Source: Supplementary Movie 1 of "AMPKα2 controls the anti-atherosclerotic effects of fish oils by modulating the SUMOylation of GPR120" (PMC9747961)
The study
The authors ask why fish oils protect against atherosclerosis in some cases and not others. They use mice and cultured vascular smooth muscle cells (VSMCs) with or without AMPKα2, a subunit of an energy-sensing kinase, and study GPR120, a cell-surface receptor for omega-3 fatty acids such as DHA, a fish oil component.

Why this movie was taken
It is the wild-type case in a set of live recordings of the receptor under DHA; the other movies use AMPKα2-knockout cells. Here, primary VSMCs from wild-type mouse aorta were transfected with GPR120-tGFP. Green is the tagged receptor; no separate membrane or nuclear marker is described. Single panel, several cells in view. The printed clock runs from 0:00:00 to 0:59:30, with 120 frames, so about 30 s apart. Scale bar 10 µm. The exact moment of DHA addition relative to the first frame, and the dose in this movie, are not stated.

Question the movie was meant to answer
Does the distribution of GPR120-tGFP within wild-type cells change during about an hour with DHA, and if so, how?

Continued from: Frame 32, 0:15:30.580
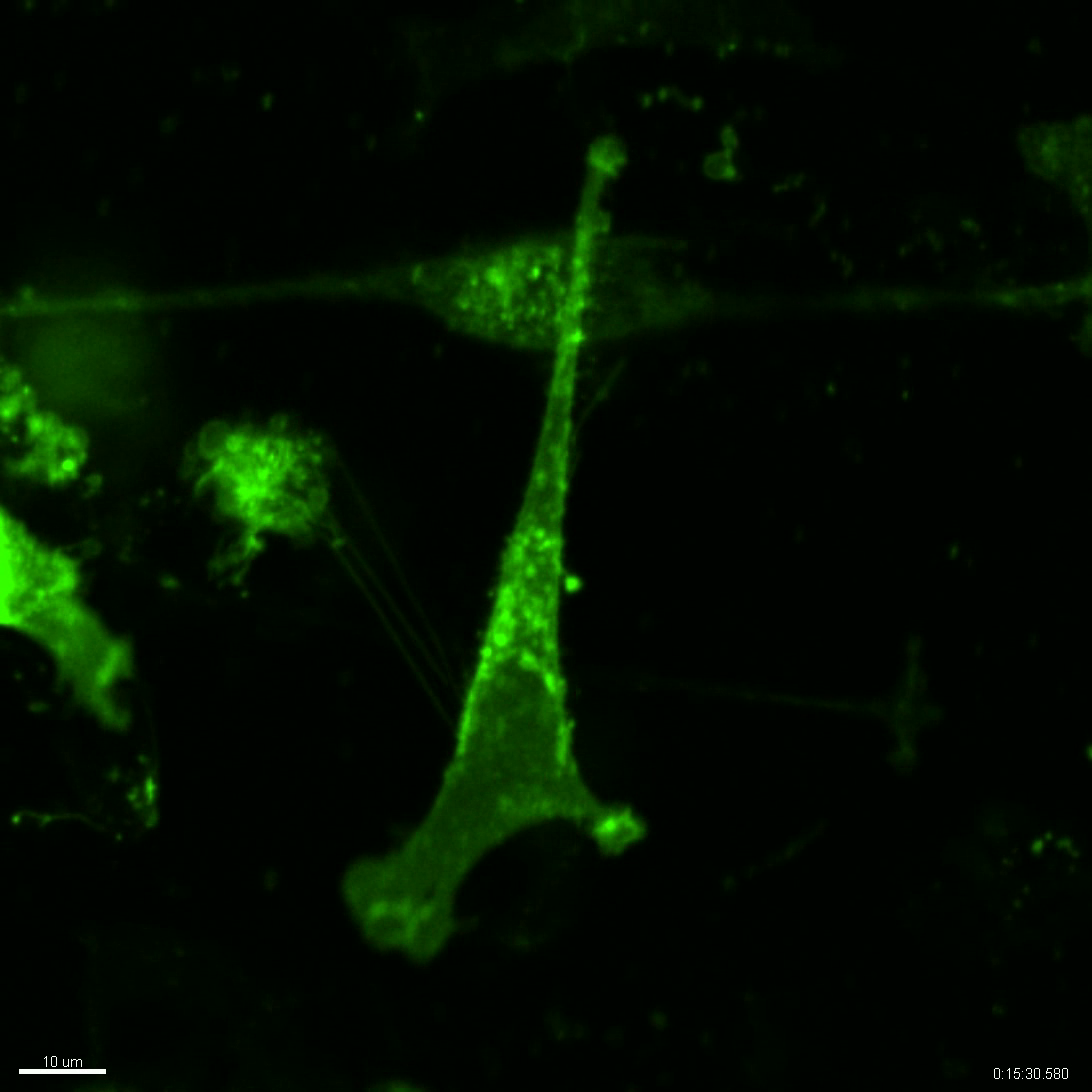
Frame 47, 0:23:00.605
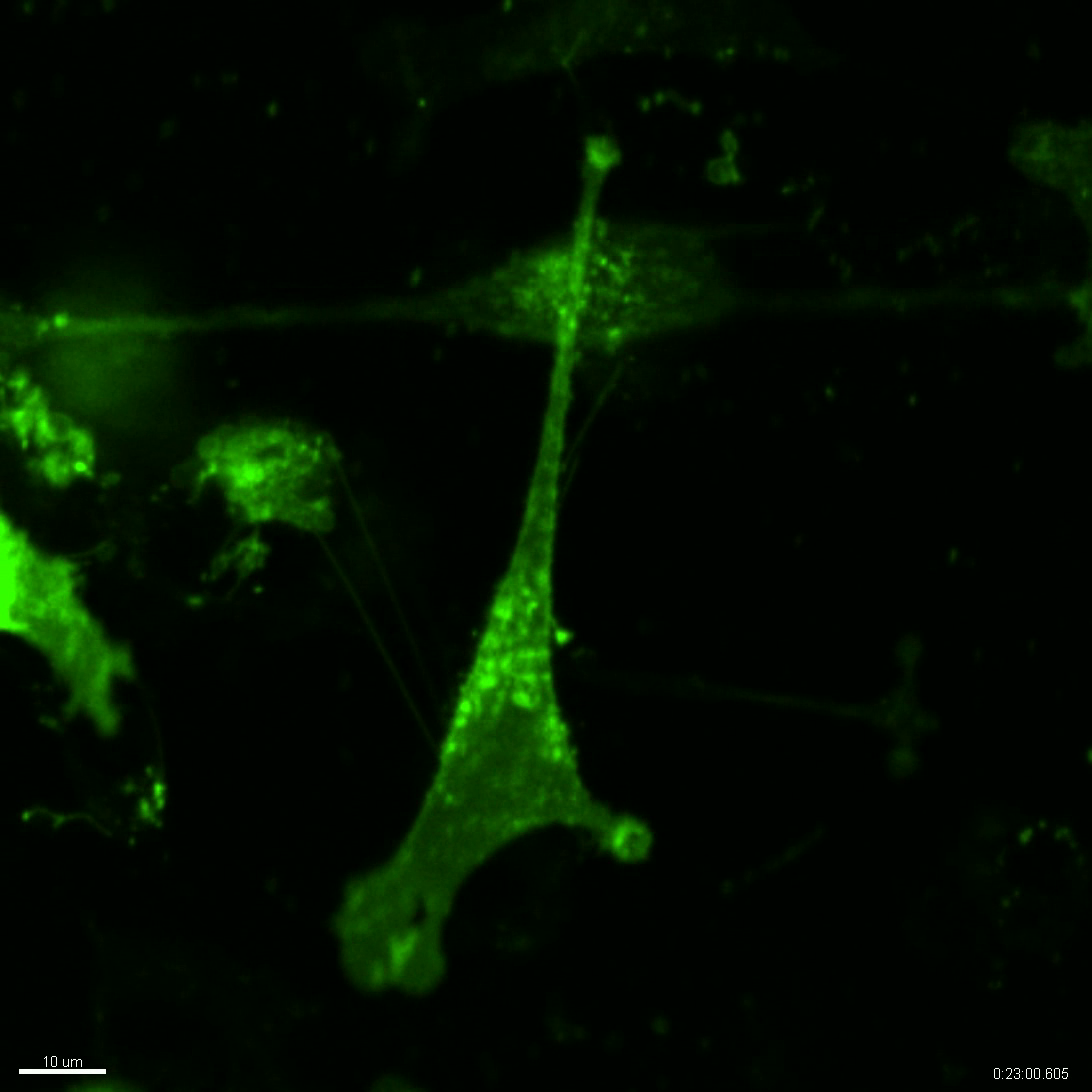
The central cell keeps hauling its contents toward the broad end, and its internal GPR120 becomes coarser. Nucleus, receptor pool and flank bead travel together about 6 µm at a steady pace while the narrow tip stays anchored, so the trailing process lengthens and thins. The broad end advances about 3 µm, and two small receptor-free gaps open in it, from about 16 and 20 minutes, probably thin or folded patches of the front. The side foot rounds into a ring-edged knob.

The previously continuous rims beside the nucleus now look weaker and broken into bright blobs that merge with the pool around its trailing shoulders. Surface receptor may be clustering or entering endosomes, but a spreading, flatter body presents less membrane edge-on, and internal membranes squeezed around the nucleus would look similar, so this is suggestive rather than proof of internalisation.

The spindle soma advances roughly 7 µm until 22:30, carrying its puncta past the crossing process, then jerks back 3–4 µm in the next 30 seconds. That is far faster than its advance, so an attachment at its leading side has probably just given way.

The rounded cell loses many of its bleb-like outlines, and its tangled membrane remnant stays tethered by a thin strand, consistent with continued detachment or stress.

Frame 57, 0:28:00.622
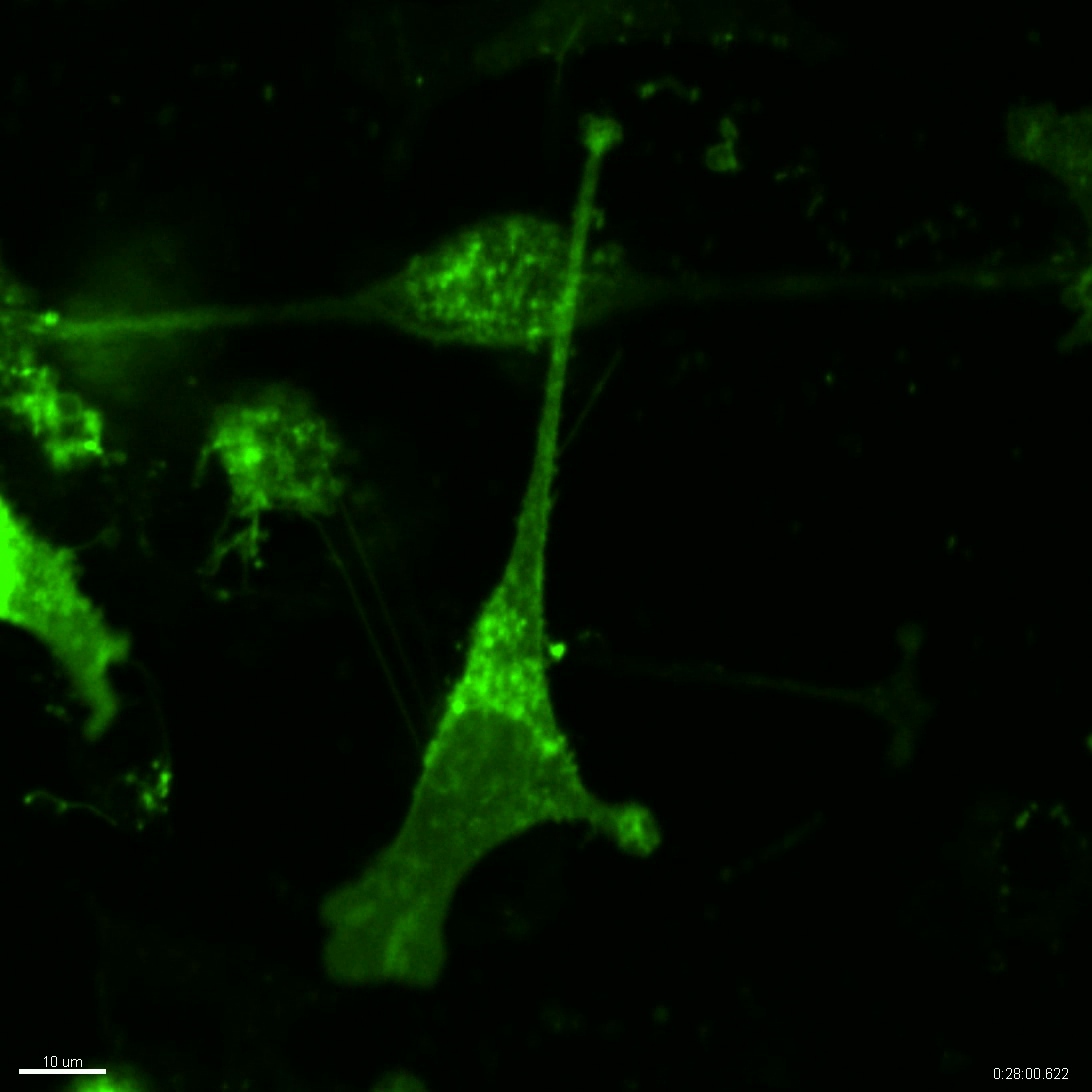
The central cell is gathering more of its internal GPR120 behind the presumed nucleus while its body keeps travelling. The separate blobs seen earlier now form a dense, granular cap with a sharp curved edge against that nucleus, probably compacted Golgi, ER and endosomes. Receptor still outlines the trailing process and front, and puncta line the flanks. Some surface receptor may have joined the cap, but crowding of membranes already inside would look the same. The flank bead moves about 3 µm toward the broad end while the tip stays anchored. The front's remaining gap closes between about 25 and 27 minutes, as if the lamella has respread or unfolded.

The spindle soma completes a recoil, falling back 8–10 µm along its own axis with its puncta. About 5 µm of this comes in the first minute, and the movement then slows and stops by about 27 minutes. One of its two leading strands is pulled into the soma by 24:00 while the other stays extended. Such a fast, decaying return suggests stored tension released when a leading adhesion failed, rather than a steered reversal.

The rounded cell swells and regains faint bleb-like outlines, and its membrane tangle stays joined to the body.

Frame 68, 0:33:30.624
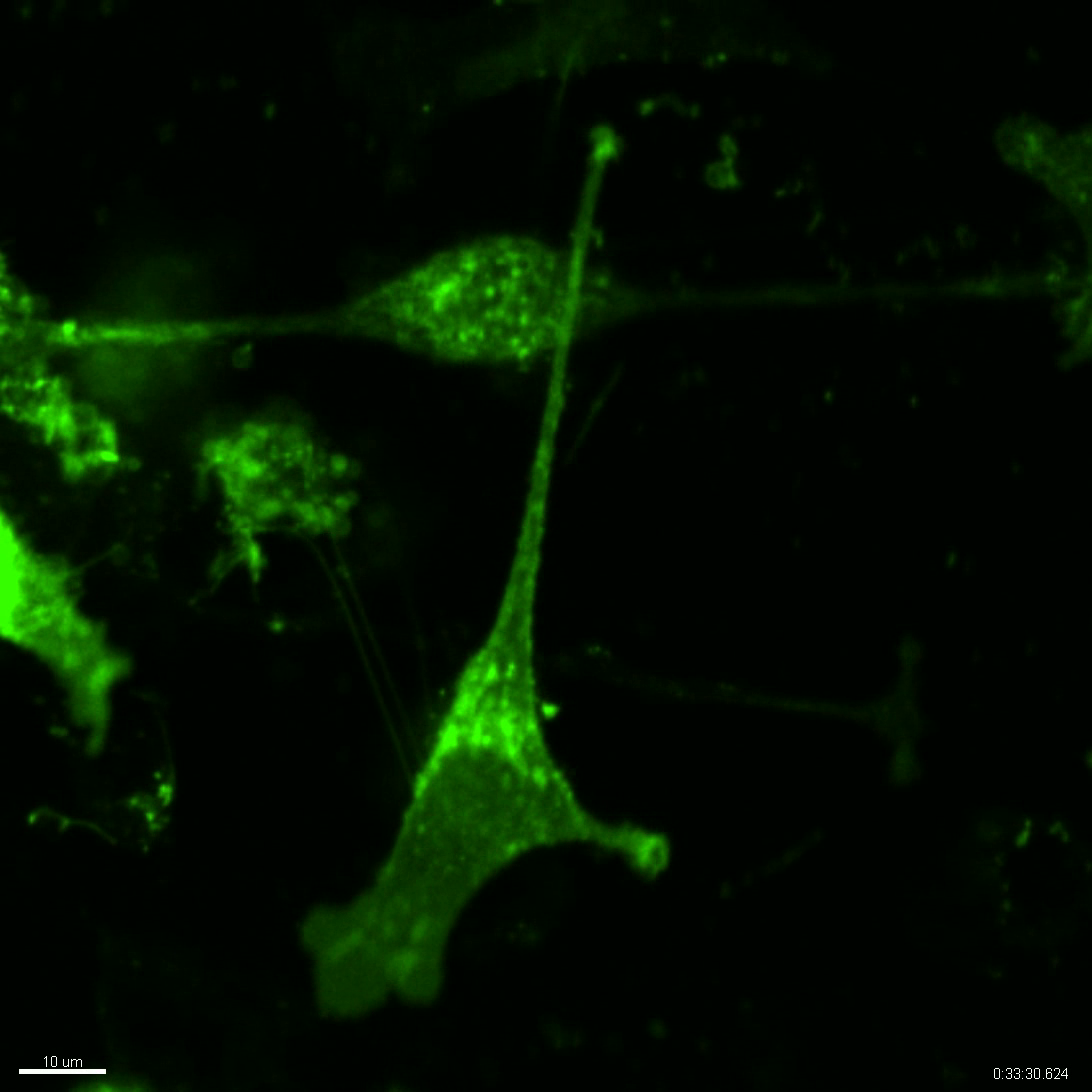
The central cell keeps its internal GPR120 packed behind the presumed nucleus as it hauls that nucleus about 2–3 µm further toward the broad end. The dense cap becomes streaky, with bright clumps reaching along both trailing flanks, probably Golgi, ER and endosomes stretched by traction. Receptor still smoothly marks the thin process, front and side foot, so surface receptor has not been visibly exhausted, though gradual endocytosis could still feed the cap. The front spreads sideways and splits into lobes, and the side foot stretches on a thinner neck. The flank bead moves about 2 µm more than the nucleus, so it is not a strict marker of body movement.

The spindle soma backs away again, slowly, by about 2–3 µm, and elongates behind. Its receptor remains in scattered puncta.

The rounded cell grows distinct round blebs from about 31 minutes, consistent with pressure-driven membrane detachment from the cortex in a stressed cell. Its fine fibres toward the central cell persist, probably retraction fibres.

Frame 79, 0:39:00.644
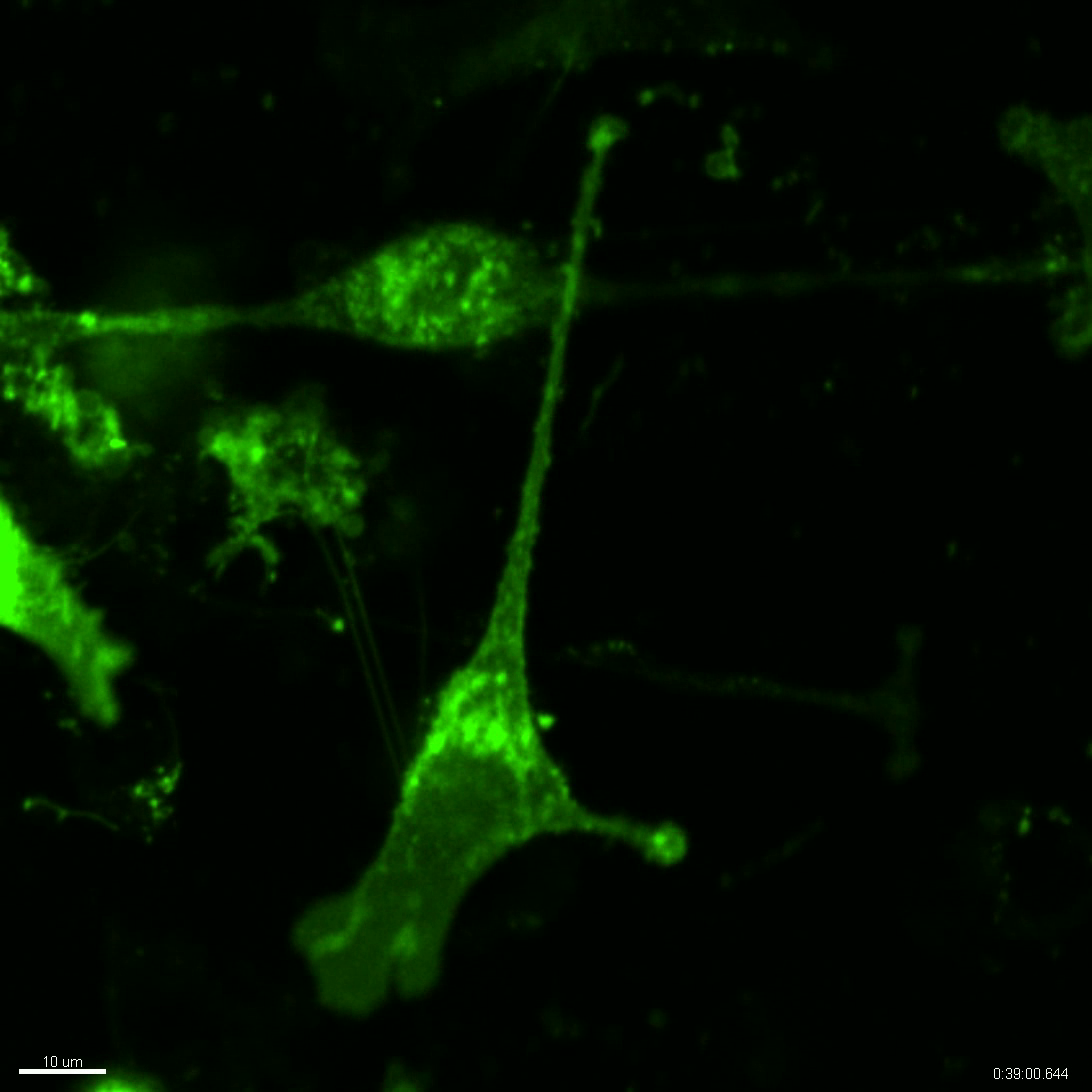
The central cell keeps its GPR120 cap pressed behind the presumed nucleus, and the cap changes texture more than extent. After drift, its rear and front edges both move about 2 µm toward the broad end, the rear only slightly more, so it shortens by well under a micrometre while streaks give way to looping ribbons. Ribbons like these suggest stacked Golgi, ER or endosomal membranes rather than only separate vesicles. Receptor still outlines the trailing process, flanks and front, so surface loss remains unproven. Body advance has slowed, and the side foot stretches about 2 µm outward into a knob on a thinner neck.

The spindle soma backs away another 4 µm or so, faster than before, mostly clearing the crossing process. It stays drawn out behind, and its puncta gather around a dark patch.

The rounded cell keeps its round blebs, while its membrane remnant spreads into a wider fork. Nearby, a receptor-bearing speck glides steadily about 7 µm toward the retraction fibres, at a little over 1 µm per minute, along a faint strand that runs on toward the central cell.

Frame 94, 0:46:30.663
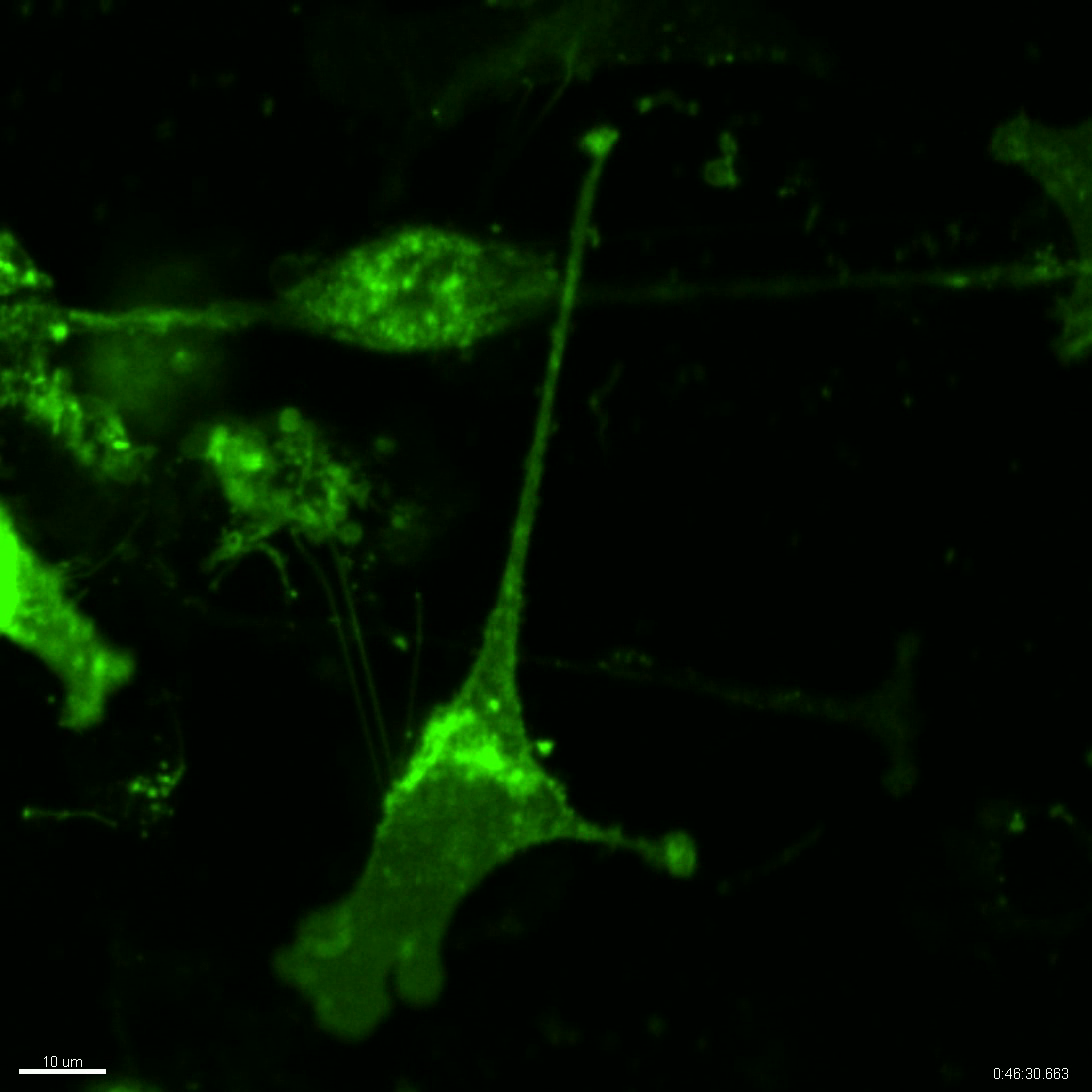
The central cell keeps condensing its internal GPR120 into a thinner crescent behind the presumed nucleus. After drift, the cap's rear edge moves about 2.5 µm toward that nucleus and its front edge less than 2 µm, so the ribbons merge into two thick streaks, one along a trailing flank and one against the nucleus, with a narrow gap between them. Crowding of Golgi, ER and endosomes as the body advances fits well; endocytosed receptor may add to it, but receptor still outlines the thinning process, flanks and front. The front gains about 2 µm and its lobes round up, while the side foot stretches further.

The spindle soma backs away only about 2 µm and becomes slightly longer. Its receptor remains in puncta.

The rounded cell's blebs enlarge, and a small receptor-bearing body becomes distinct just outside it from about 43 minutes, possibly a shed vesicle.

The gliding speck advances another 7 µm and crosses the retraction fibres without stopping, so they are not its destination; it keeps to the faint strand, which probably carries it.

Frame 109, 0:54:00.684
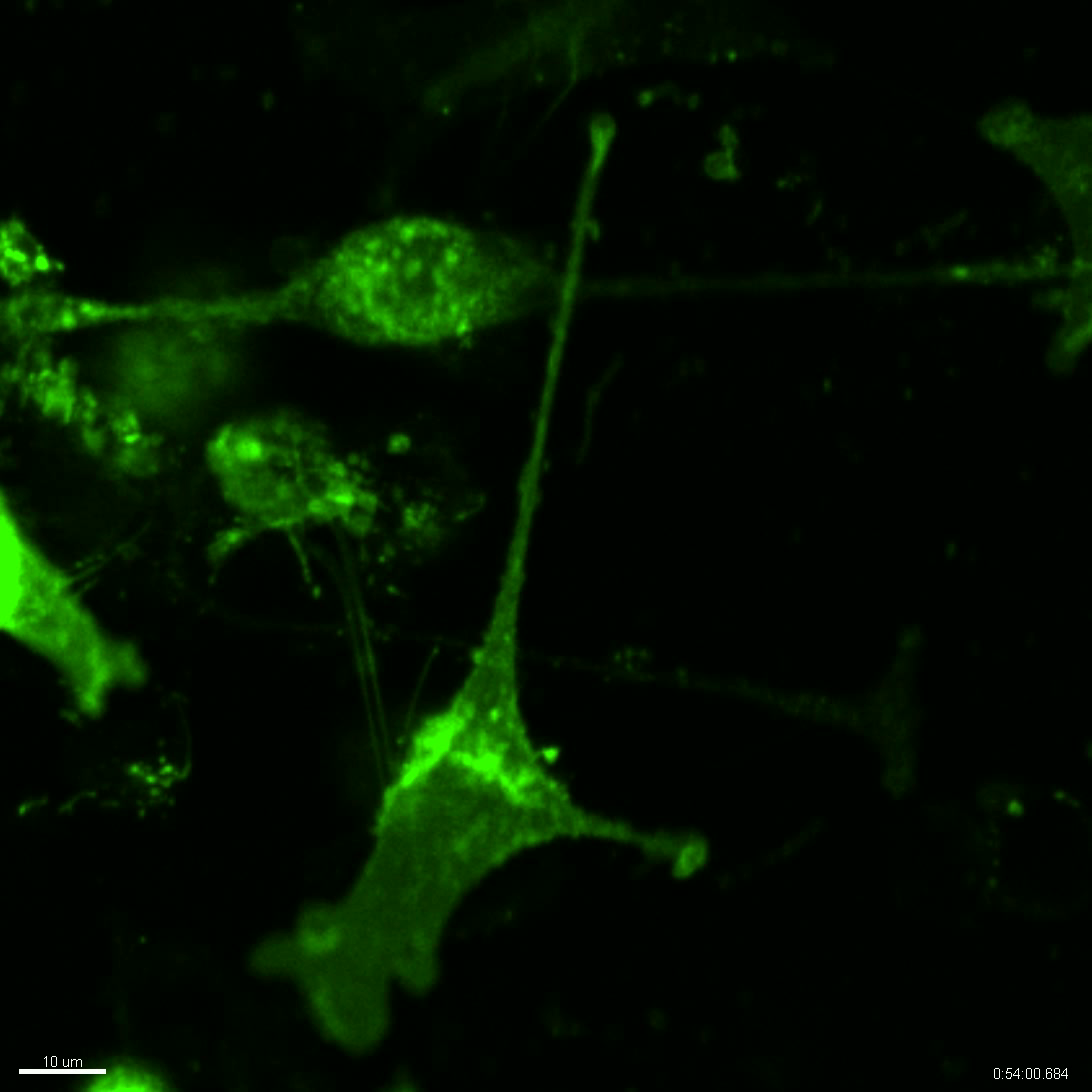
The central cell has nearly stopped advancing, and its internal GPR120 is redistributing within the cap behind the presumed nucleus. The gap in the crescent widens, leaving a dense clump along one trailing flank and a narrower band against the nucleus, with loose puncta behind. As body travel is only about 1 µm after drift, compression alone explains this less well; Golgi or endosome rearrangement is likely. Receptor still outlines the process and front, so bulk surface loss is not evident. The front remains active, pushing one lobe about 3 µm sideways while another shrinks. A thin fibre behind the cell, now with a free outer end, shortens toward it by about 6 µm, as a released retraction fibre would.

The spindle soma shortens slightly, its puncta scattered around a dark patch.

The rounded cell's blebs fade into a smoother outline, while a haze beside it resolves into many small puncta and the small body outside it moves further away. The cell is probably shedding or leaving behind receptor-bearing membrane, although material settling into focus would look similar.

The gliding speck reaches the central cell's flank around 52–54 minutes. Its faint strand continues beyond that cell to a dim neighbour's T-shaped end, so it may be cargo on that neighbour's process rather than a free fragment; docking is unproven.

